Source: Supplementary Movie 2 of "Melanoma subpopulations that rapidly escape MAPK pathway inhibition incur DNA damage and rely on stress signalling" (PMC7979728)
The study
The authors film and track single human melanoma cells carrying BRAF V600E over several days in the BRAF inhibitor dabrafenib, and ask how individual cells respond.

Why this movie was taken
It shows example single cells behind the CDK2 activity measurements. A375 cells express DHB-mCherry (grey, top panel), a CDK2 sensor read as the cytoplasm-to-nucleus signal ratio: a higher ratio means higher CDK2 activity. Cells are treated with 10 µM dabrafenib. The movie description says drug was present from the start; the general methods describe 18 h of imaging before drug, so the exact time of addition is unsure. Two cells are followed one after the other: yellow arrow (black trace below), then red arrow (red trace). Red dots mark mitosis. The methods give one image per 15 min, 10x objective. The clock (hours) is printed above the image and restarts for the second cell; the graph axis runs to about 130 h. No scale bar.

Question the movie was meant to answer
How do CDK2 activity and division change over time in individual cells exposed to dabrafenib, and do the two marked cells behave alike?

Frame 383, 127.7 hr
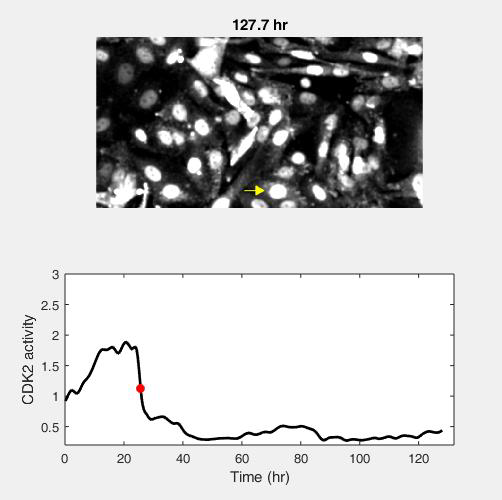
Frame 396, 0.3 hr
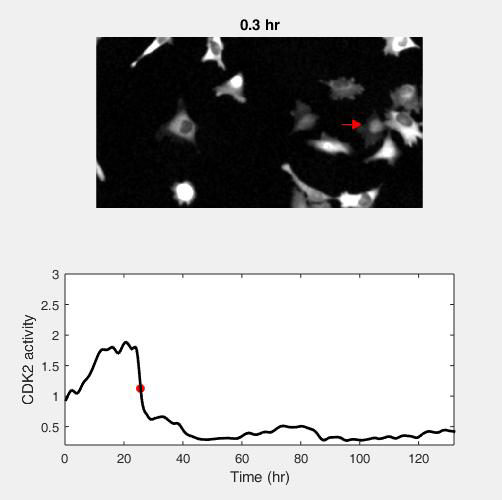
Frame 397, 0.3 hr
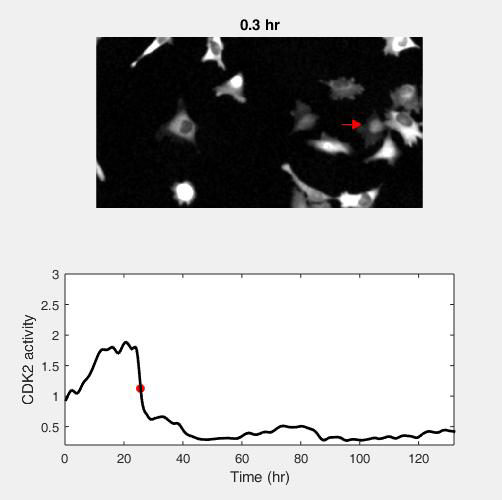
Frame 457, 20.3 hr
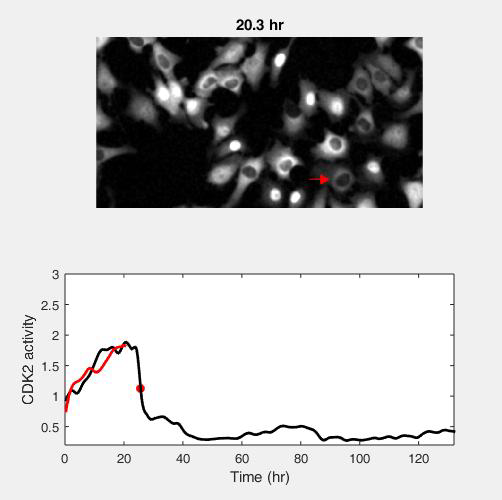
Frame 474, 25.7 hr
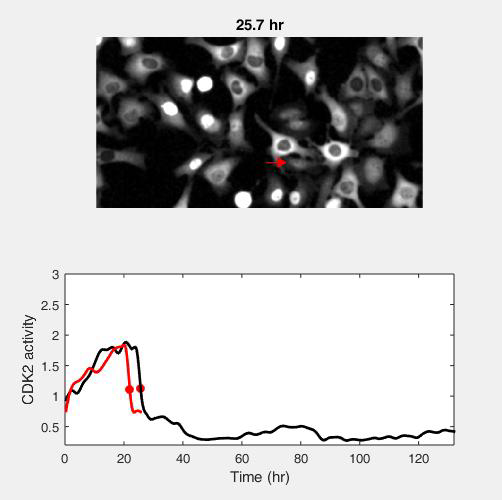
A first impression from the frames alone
The escape cycle appears faster and reaches higher CDK2 than the cycle completed at the start. Taken from my summary reading of the red trace, because the final sheets stop at frame 474: CDK2 passes 1 by about 100 h, peaks near 2.7 near 108 h, and mitosis follows at about 114 h, roughly 14 h later. In the first cycle the same cell crossed 1 within about 3 h, peaked near 1.85 and divided at about 21.6 h, so nearly 19 h. Inference: a cell returning from days of arrest may over-activate CDK2 (accumulated cyclin E, low p21/p27, large size) and compress S/G2, which could leave replication incomplete. Alternatives: the first cycle was slowed by drug, or haze in a thin cytoplasm or nuclear background subtraction inflates a ratio whose denominator is small.

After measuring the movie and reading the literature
One escaping cell's late cycle is not sped up
One melanoma cell that woke after three days of drug arrest showed a taller CDK2 signal and a shorter run to division than in its first cycle, but in five other cells plotted by the authors none divided sooner after waking and only two peaked higher.

What could not be tested comes first: there is no S-phase marker, and no second traced escapee at 10 uM. Compression of S/G2 was therefore never measured; only the time from CDK2>1 to mitosis was.

The observation holds in the one cell available. Its plotted ratio tops out near 1.85 in the first cycle and 2.6-2.7 at 108 h; CDK2 exceeds 1 for about 20 h before the first mitosis and about 14.8 h before the second. The images agree: the nucleus empties from 104 to 109 h, further than in the first cycle. The difference survives every background offset I tried, but the height ranges from 2.5 to 5.2, because the nucleus is only about 30 grey levels above a clipped floor. After 110 h a bright body lies over the nucleus and lowers the reading. Part of the fall, from 2.9 to 2.2, came before that overlap, so the fall is only partly an artefact.

The proposed rule, that cells returning from arrest over-activate CDK2 and hurry to mitosis, is not supported. In five cells with a pre-arrest and a post-arrest cycle plotted by the authors (Fig. 2b, Supp. Fig. 9; read by eye), the interval was shorter after arrest in 0 of 5, longer in 4 and equal within error in 1. The peak was higher in 2 of 5 and lower in 3. With the movie cell the counts are 1 of 6 shorter and 3 of 6 higher. Its 14.8 h lies at the short end of the escape range; the long first cycle is the odd part. The other traced cell also has a first cycle over 20 h. Drug or plating may have slowed both, but that is inference.

Three points go against my reading. This peak is above every other I read (maximum 2.42). The five pairs are author-chosen examples at 1 uM. And the 10 uM heatmap is clipped at 1.75, so a dose-specific effect is open. An untreated cell also rises to 2.35 late without arrest, but that is one cell. Untreated intervals run from about 9 to 14 h, so 14.8 h is only marginally long.

The paper already reports slower DNA synthesis, under-licensing and damage in drug-cycling cells. The nearest opened papers report replication defects around G1 arrest, not faster cycles.

Verdict: a real difference in one cell; "not real" refers to the general effect. Low interest.

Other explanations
(1) Over-activated CDK2 with compressed S/G2. The tests it needs, an S-phase reporter and paired cycles at 10 uM, cannot be run here. For: peak above both cells' first cycles, Movie 1 and all plotted cells; survives offset change. Against: 0 of 5 pairs shorter, 3 of 5 peak lower. As a rule 0.06; that this one cell truly had higher CDK2 because of arrest, 0.2. (2) Background artefact as sole cause of the peak: for, nucleus only 27-36 levels above a clipped floor; against, higher at every offset tried. 0.15; likely an amplifier. (3) Bright body: arrives after the peak and lowers the reading, so rejected for the peak; partial cause of the fall, about 0.5, since part of the fall precedes overlap. (4) Time in culture or density: one untreated Fig 2b cell goes from about 1.6-1.7 to 2.35 in a later cycle without arrest; against, 3 of 5 plotted drug pairs peak lower late. About 0.35 as a contribution. (5) Tracking swap: position is continuous over the frames inspected, 669-761; under 0.05.

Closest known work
PMC7979728 (source, opened): same cells; escape, replication stress, under-licensing, slower DNA synthesis; does not compare cycle length or peak. PMC9575185 (opened passages): BRAF V600E colorectal cells escape G1 arrest in MEK inhibitor and replicate with some replication genes low; no CDK2 sensor in the passages read. PMC8922273 (opened passages): long CDK4/6-inhibitor arrest leaves poor licensing and replication stress after washout in RPE1; the passages give no support for compression. PMC8860095 (abstract in search only): forced cyclin E shortens G1 and causes under-licensing. Left as new: only one 10 uM cell with a 2.7 peak, untested for cause.

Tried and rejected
Automatic centring locked on neighbours or the arrow. First dark-nucleus detector printed nothing. The second labelled gaps between cells; its rising late ratios in both dabrafenib and untreated A375 panels are therefore not used for or against. Brightness steps: panel median 48-54, saturated fraction 0.075-0.091, no jump. Offset artefact as sole cause: not borne out. Bright body as cause of the peak: it arrives afterwards. My earlier statement that 14.8 h is slow against untreated cells is narrowed: Movie 1 gives about 10.6-10.8 h, but the untreated Fig 2b cell read by eye spans roughly 9-14 h, so 14.8 h is near or just above the upper end.

